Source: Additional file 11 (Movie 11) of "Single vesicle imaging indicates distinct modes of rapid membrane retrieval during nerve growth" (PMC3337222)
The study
The authors briefly label the surface membrane of single growth cones of cultured Xenopus laevis spinal neurons with lipophilic FM dyes puffed from a micropipette, and use fast confocal imaging to follow how membrane is taken up during axon extension. Surface dye washes off quickly, whereas dye in internalised membrane is retained.

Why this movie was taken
It samples one growth cone twice, with two spectrally separable dyes. FM 2-10 (green) is puffed first, at 00:00, and FM 5-95 (red) later from a second micropipette. Arrows in the first frame mark the two pulses. No drug treatment is mentioned; cells are on uncoated glass. Single panel, green and red merged. The printed clock (min:s) runs from -00:01 to 01:19 over 60 frames; the described protocol has a pause of about 20 s in imaging, so the clock may jump. The time of the second pulse is unsure: the caption says 00:38, the text 40 s, the label in the frame 00:18. Scale bar 5 µm.

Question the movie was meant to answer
Where in the growth cone does each dye label internalised membrane, and how do the locations at the two times compare?

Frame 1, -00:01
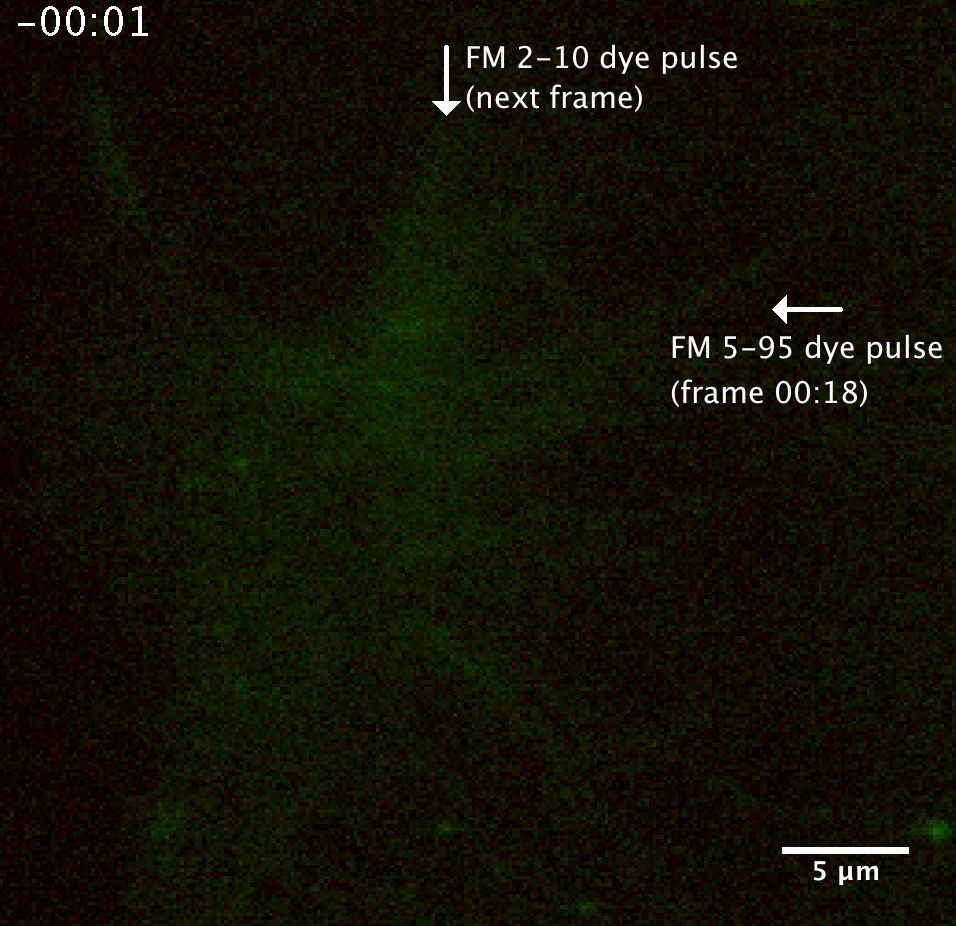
This is the growing tip of a Xenopus spinal axon. A growth cone normally has a central domain, where microtubules deliver organelles and vesicles, and a flat, actin-rich periphery that spreads and sends out filopodia. Extension needs net addition of surface membrane, by exocytosis of vesicles carried down the axon, yet growth cones also take membrane back in, by clathrin-dependent routes or by larger actin-driven ones such as macropinocytosis. That retrieval can recycle receptors and adhesion molecules, adjust surface area, or send membrane back toward the cell body.

FM dyes insert into the outer leaflet and fluoresce there but cross membranes poorly, so after washout only membrane that was internalised while the dye was present should stay bright. Two separable dyes therefore ask whether uptake sites persist or shift between pulses.

Neither pulse has arrived, and the growth cone has no clear internal labelled structures. Its broad body and a few tapering processes, probably filopodia, are only just visible in the FM 2-10 channel, probably from autofluorescence or a trace of leaked dye. The FM 5-95 channel shows only noise. A few faint specks predate the pulse, including some apparently beyond the cell, so they cannot be counted as new uptake later.

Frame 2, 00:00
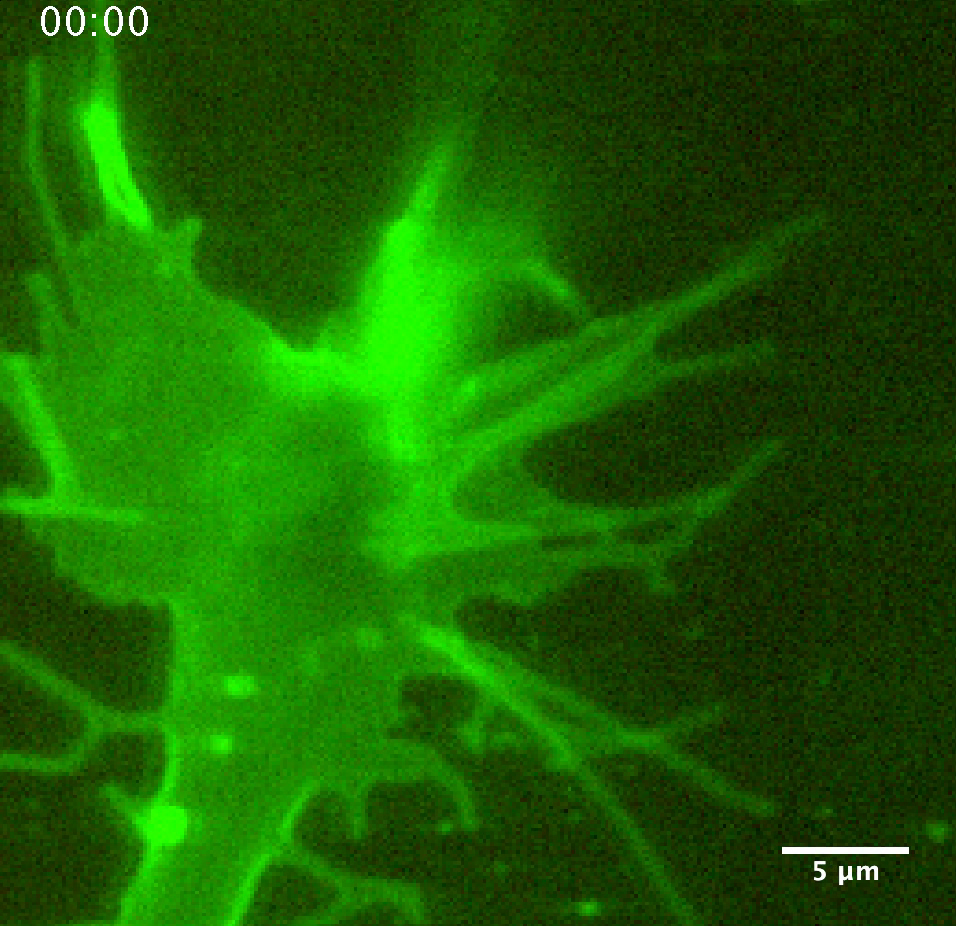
FM 2-10 has inserted into the growth cone's plasma membrane within about a second, lighting up the axon shaft, the flat lamella and filopodia several micrometres long. So fast and continuous a rise is what partitioning into accessible surface membrane would produce; it is not yet evidence of uptake, because surface and internal dye look alike until washout.

The uneven brightness mostly tells us how much membrane lies in the light path. Edges and filopodia stand out, and the brightest, blurred ridge at the distal margin is probably folded or ruffled membrane rising out of focus, though stronger exposure to the puff could contribute. Ruffles are candidate sites for macropinocytosis, but only retained dye would show that here.

Round bright spots in the axon neck could be surface protrusions, infoldings or very early endosomes. The faint pre-pulse signal coincided with the ridge and the large spot at the axon's edge, which favours leaked dye over autofluorescence.

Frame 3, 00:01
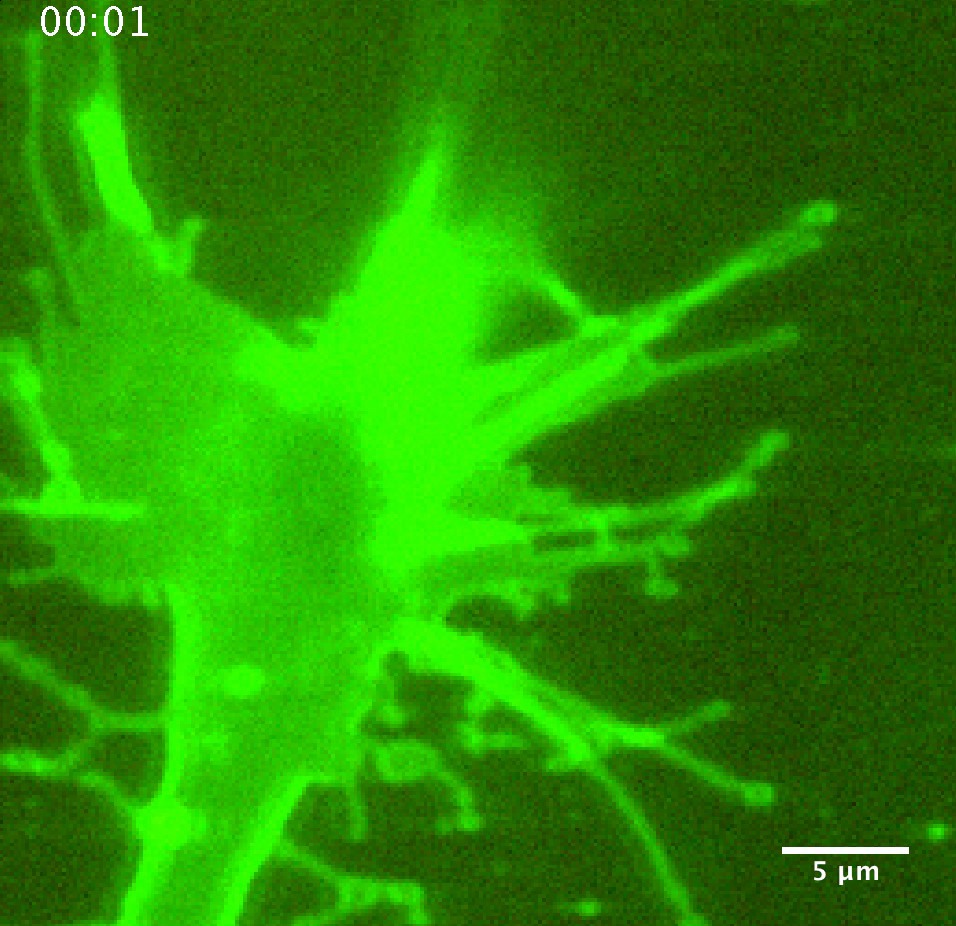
The growth cone's surface is still loading with FM 2-10: axon, lamella and filopodia all brighten, and so does the surrounding medium, so dye is still being supplied and none of this signal can yet be called uptake. The central domain stays relatively dim, as expected if the dye is confined to membrane while the focal plane passes through thicker cytoplasm.

The periphery has also changed shape within about a second. Filopodial tips now look bulbous, thin processes carry small knobs, and the webs between them have scalloped edges. Beside the axon neck, the lamella has drawn back by 1–2 µm, leaving a rounded patch among its processes. Better contrast explains some of the knobs, but not the shifted margin. The likely cause is a sudden fall in membrane tension or in adhesion, perhaps from dye expanding the outer leaflet or from the puff's flow; ordinary actomyosin retraction is usually slower. Of the neck spots, the largest persists, while the others fade into the brighter surface.

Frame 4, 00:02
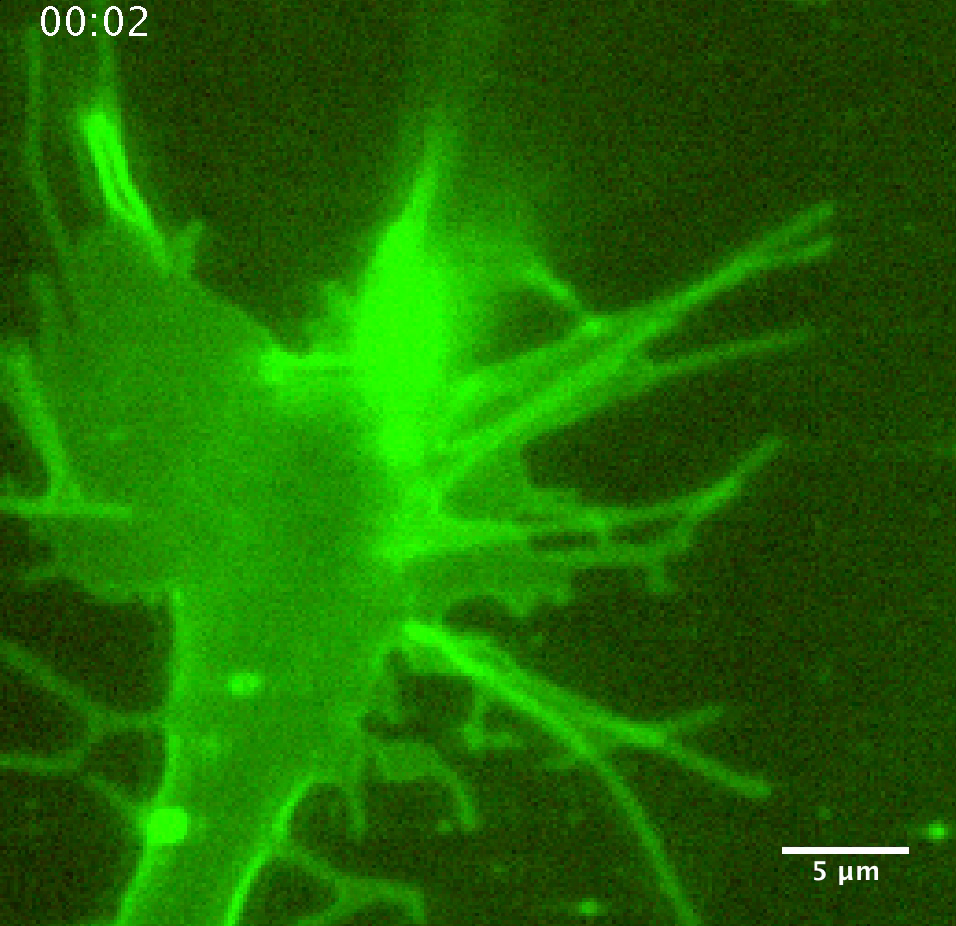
FM 2-10 is now leaving the growth cone's outer membrane as the puff clears: within about a second the medium, axon, lamella and filopodia all dim, as expected for a weakly partitioning dye. Because surface dye remains, retention cannot yet be equated with uptake.

As the general signal falls, the distal ridge stands out as a narrower bright mass, with a thin band joining it to a spot at the lamellar edge. This could be thick, folded membrane that unloads slowly, or membrane beginning to be internalised. The smaller neck spot also persists and is a candidate endosome; the large spot at the axon's edge is not, since it predates the pulse, and specks off the cell stay bright too.

Most filopodia have lost their bulbous tips and taper again, some reaching about 0.5 µm further, so that shape change was largely reversible. This fits a brief disturbance from dye insertion or flow, though fading glare exaggerates the slimming. The gap beside the neck remains open.

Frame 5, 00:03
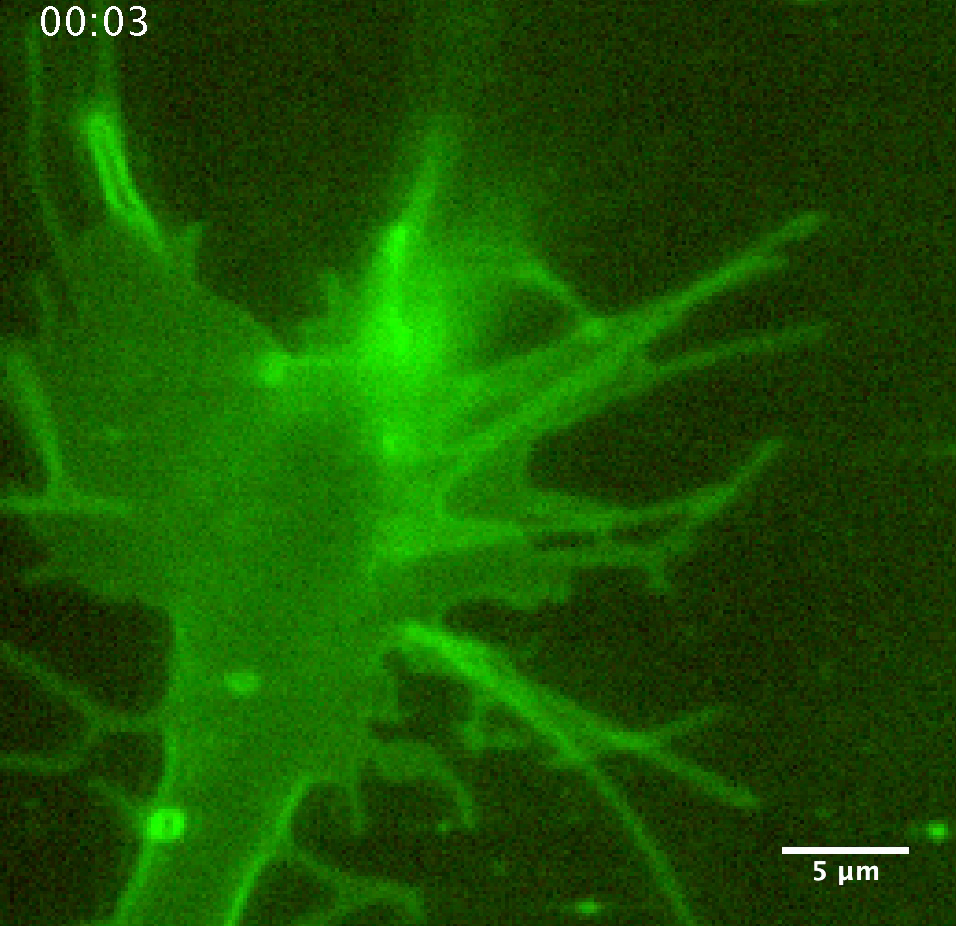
FM 2-10 continues to leave the growth cone's outer membrane, and the distal ridge now gives up much of its dye along with the axon, lamella and filopodia. Most of the ridge's membrane was therefore still open to the medium, which favours folded or ruffled surface over bulk uptake. Its earlier saturation prevents comparing its rate of loss with the rest of the cell.

Within the ridge, a thin streak, a diffuse core and a small spot at its base now stand out. The basal spot, the lamellar-edge spot and the neck spot could be early endosomes, but all sit in membrane that is still unloading, so retention is unproven.

The large body at the axon's edge, about 1.5 µm across, now shows a dim centre inside a bright rim. That suggests dye in a limiting membrane, perhaps a bleb or vacuole; since it predates the pulse, it still cannot count as new uptake.

Among the filopodia, one distal tip is about 1.5–2 µm shorter while a neighbour reaches slightly farther, suggesting independent tip movements or shifts in focus rather than general retraction.

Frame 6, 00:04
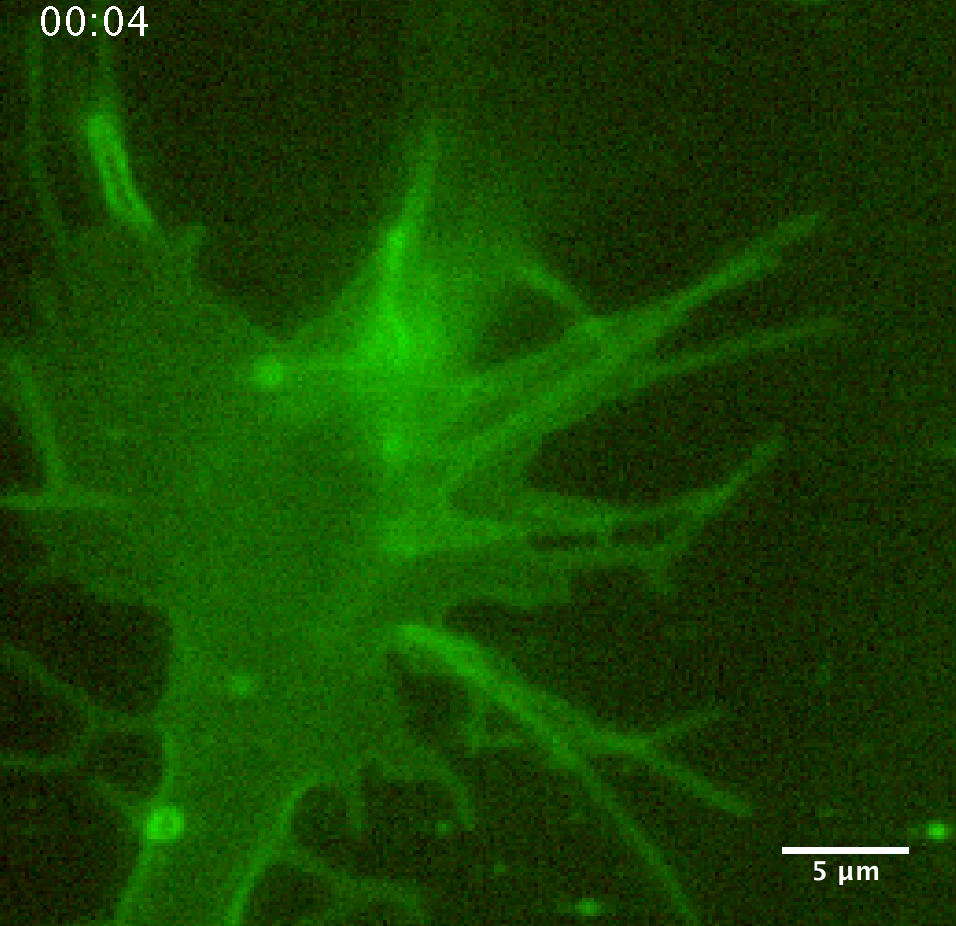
The growth cone's margin is spreading back out while FM 2-10 keeps leaving its surface. Beside the axon neck, lamella now fills much of the gap and rejoins the patch isolated at 00:01. Near the distal ridge, a ragged edge with a small spike becomes a smooth, dim web. Both advances are roughly 1 µm within about a second, fast for actin assembly alone, so thin membrane is probably relaxing or unfolding back over existing actin as the puff's disturbance fades. A small focus shift could contribute.

The lamellar-edge spot has become a rounder body, about 1 µm across, and still stands out although it too dims. That could be a ruffle or fold rounding up, possibly closing into a macropinosome, but it remains joined to the ridge by a faint band, so scission is not shown. The neck spot fades markedly, which weakens its case as a sealed endosome: its membrane may still be open to the medium, or it has drifted out of focus. The ridge's basal spot also dims but remains distinct.

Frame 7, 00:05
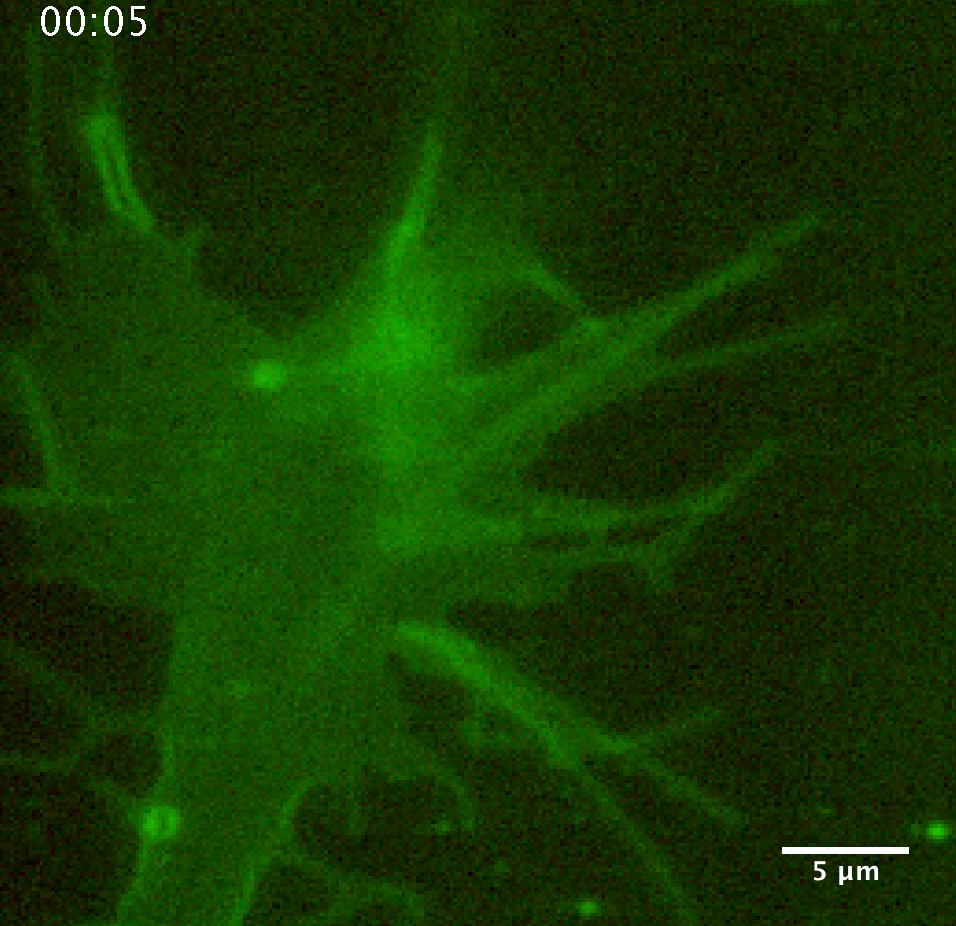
FM 2-10 keeps washing out of the growth cone's outer membrane, and the places that hold on to dye are narrowing. Axon, lamella and filopodia all dim again, with little change in outline. Within the distal ridge, the thin streak and basal spot blur into a diffuse glow, and the neck spot is barely above the axon surface. These sites therefore look more like folds or pits still open to the medium than sealed endosomes, although small vesicles moving out of focus would look the same.

The lamellar-edge body behaves differently: it stays in place and changes little while the membrane around it fades, so its contrast rises. That makes it the best current candidate for retained dye, perhaps a closing macropinosome, but a compact fold that unloads slowly is equally possible. A faint band still links it to the ridge.

The pre-existing body at the axon's edge keeps its bright rim, again suggesting a membrane-bounded bleb or vacuole.

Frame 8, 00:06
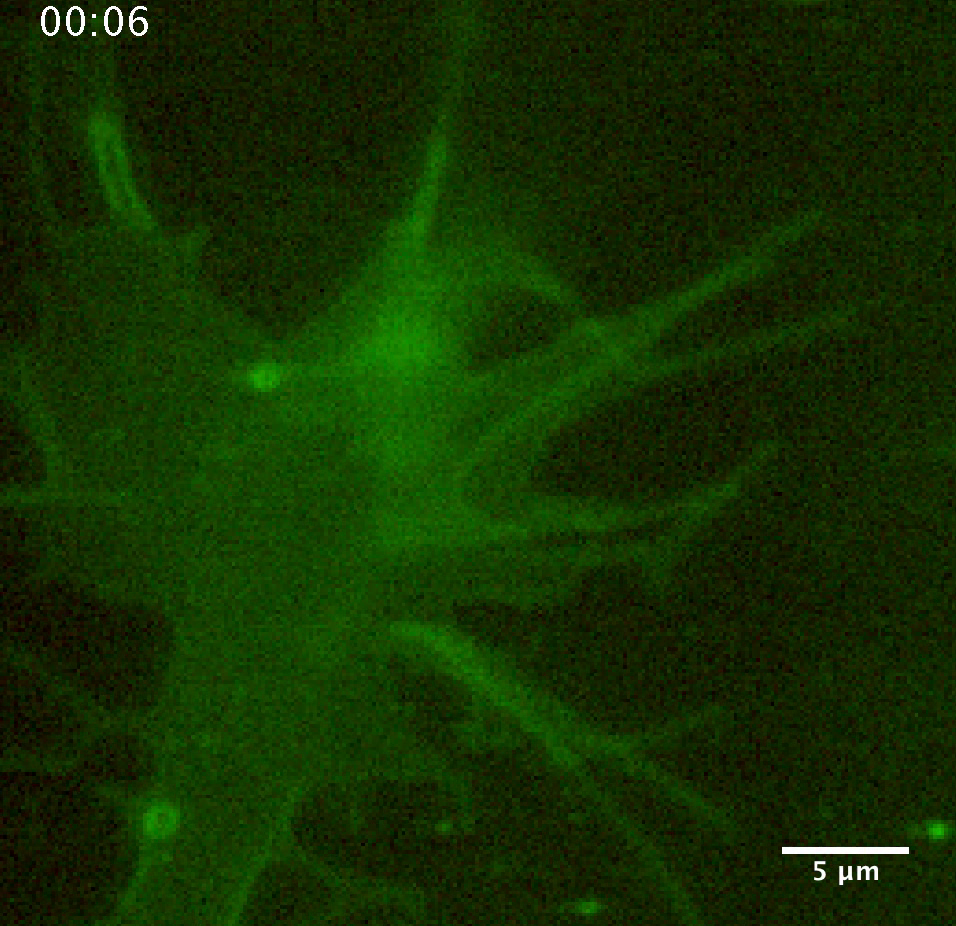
The growth cone is still clearing FM 2-10 from its outer membrane, but more slowly than in the first seconds after the puff. Axon, lamella and filopodia dim modestly and the cell outline hardly changes. The readily accessible dye has probably mostly gone, leaving a slower tail from membrane that exchanges poorly with the medium, perhaps in folds or at the adherent underside, plus any dye already internalised.

The lamellar-edge body is still the sharpest new focus. It dims slightly and looks a little more compact, while its band to the distal ridge becomes barely detectable. That fits a rounding, closing macropinosome, but equally a fold draining dye, and the lost band does not prove scission because all nearby membrane is fading.

The distal ridge keeps a broad, soft core without resolved vesicles, so thick membrane or out-of-focus endosomes both remain possible. The body at the axon's edge keeps its rim and dim centre, again consistent with a membrane-bounded bleb or vacuole.

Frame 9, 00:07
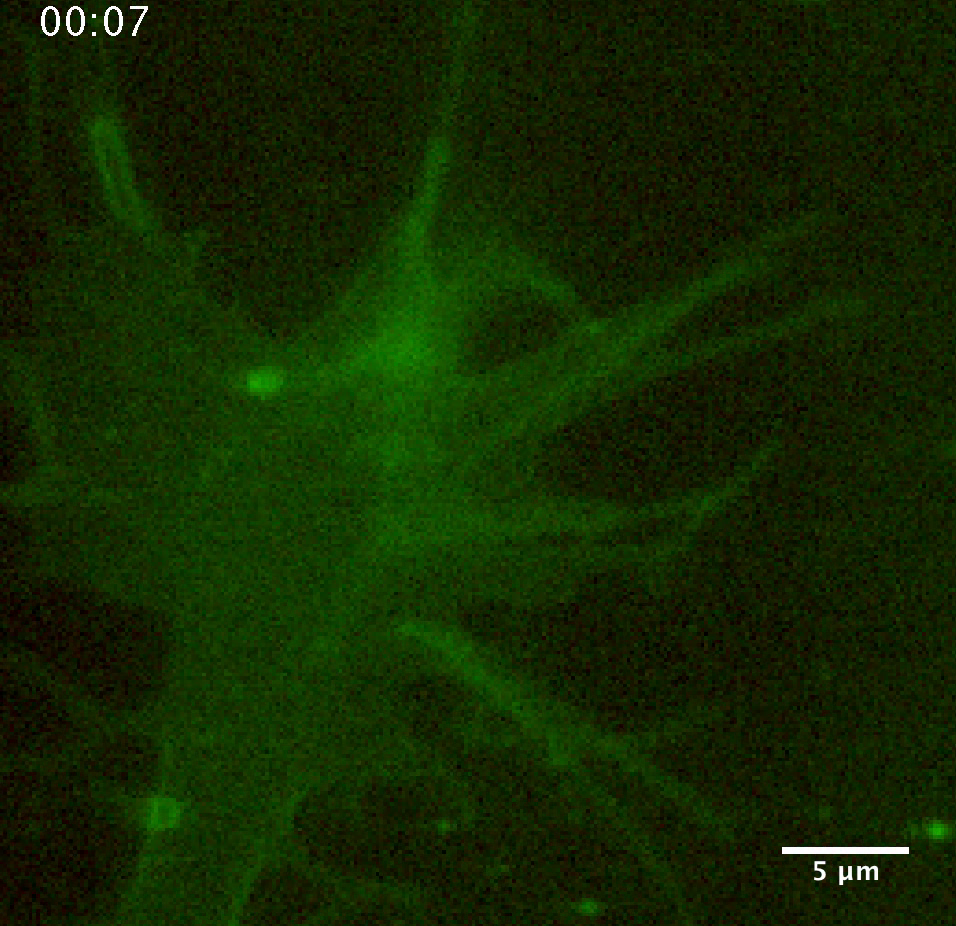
The growth cone is still losing FM 2-10 from its outer membrane: lamella, filopodia and axon edges dim again, while the lamellar-edge body holds its brightness. This widening contrast strengthens the case that its membrane exchanges poorly with the medium, as a closed or closing macropinosome would, but a tight fold would do the same.

That body also widens slightly and sits about 0.2 µm closer to the central domain. The specks off the cell do not move, so this is not stage drift. Retrograde actin flow might carry it inward, but one small step could also be flexing or wobble. Between it and the distal ridge, a faint tapering wedge of labelled membrane is visible again, so the earlier fading of the band was not separation.

The ridge itself dims without resolving into vesicles. The pre-existing body at the axon's edge loses its clear rim and looks irregular, probably because it tilted or left focus rather than collapsed.

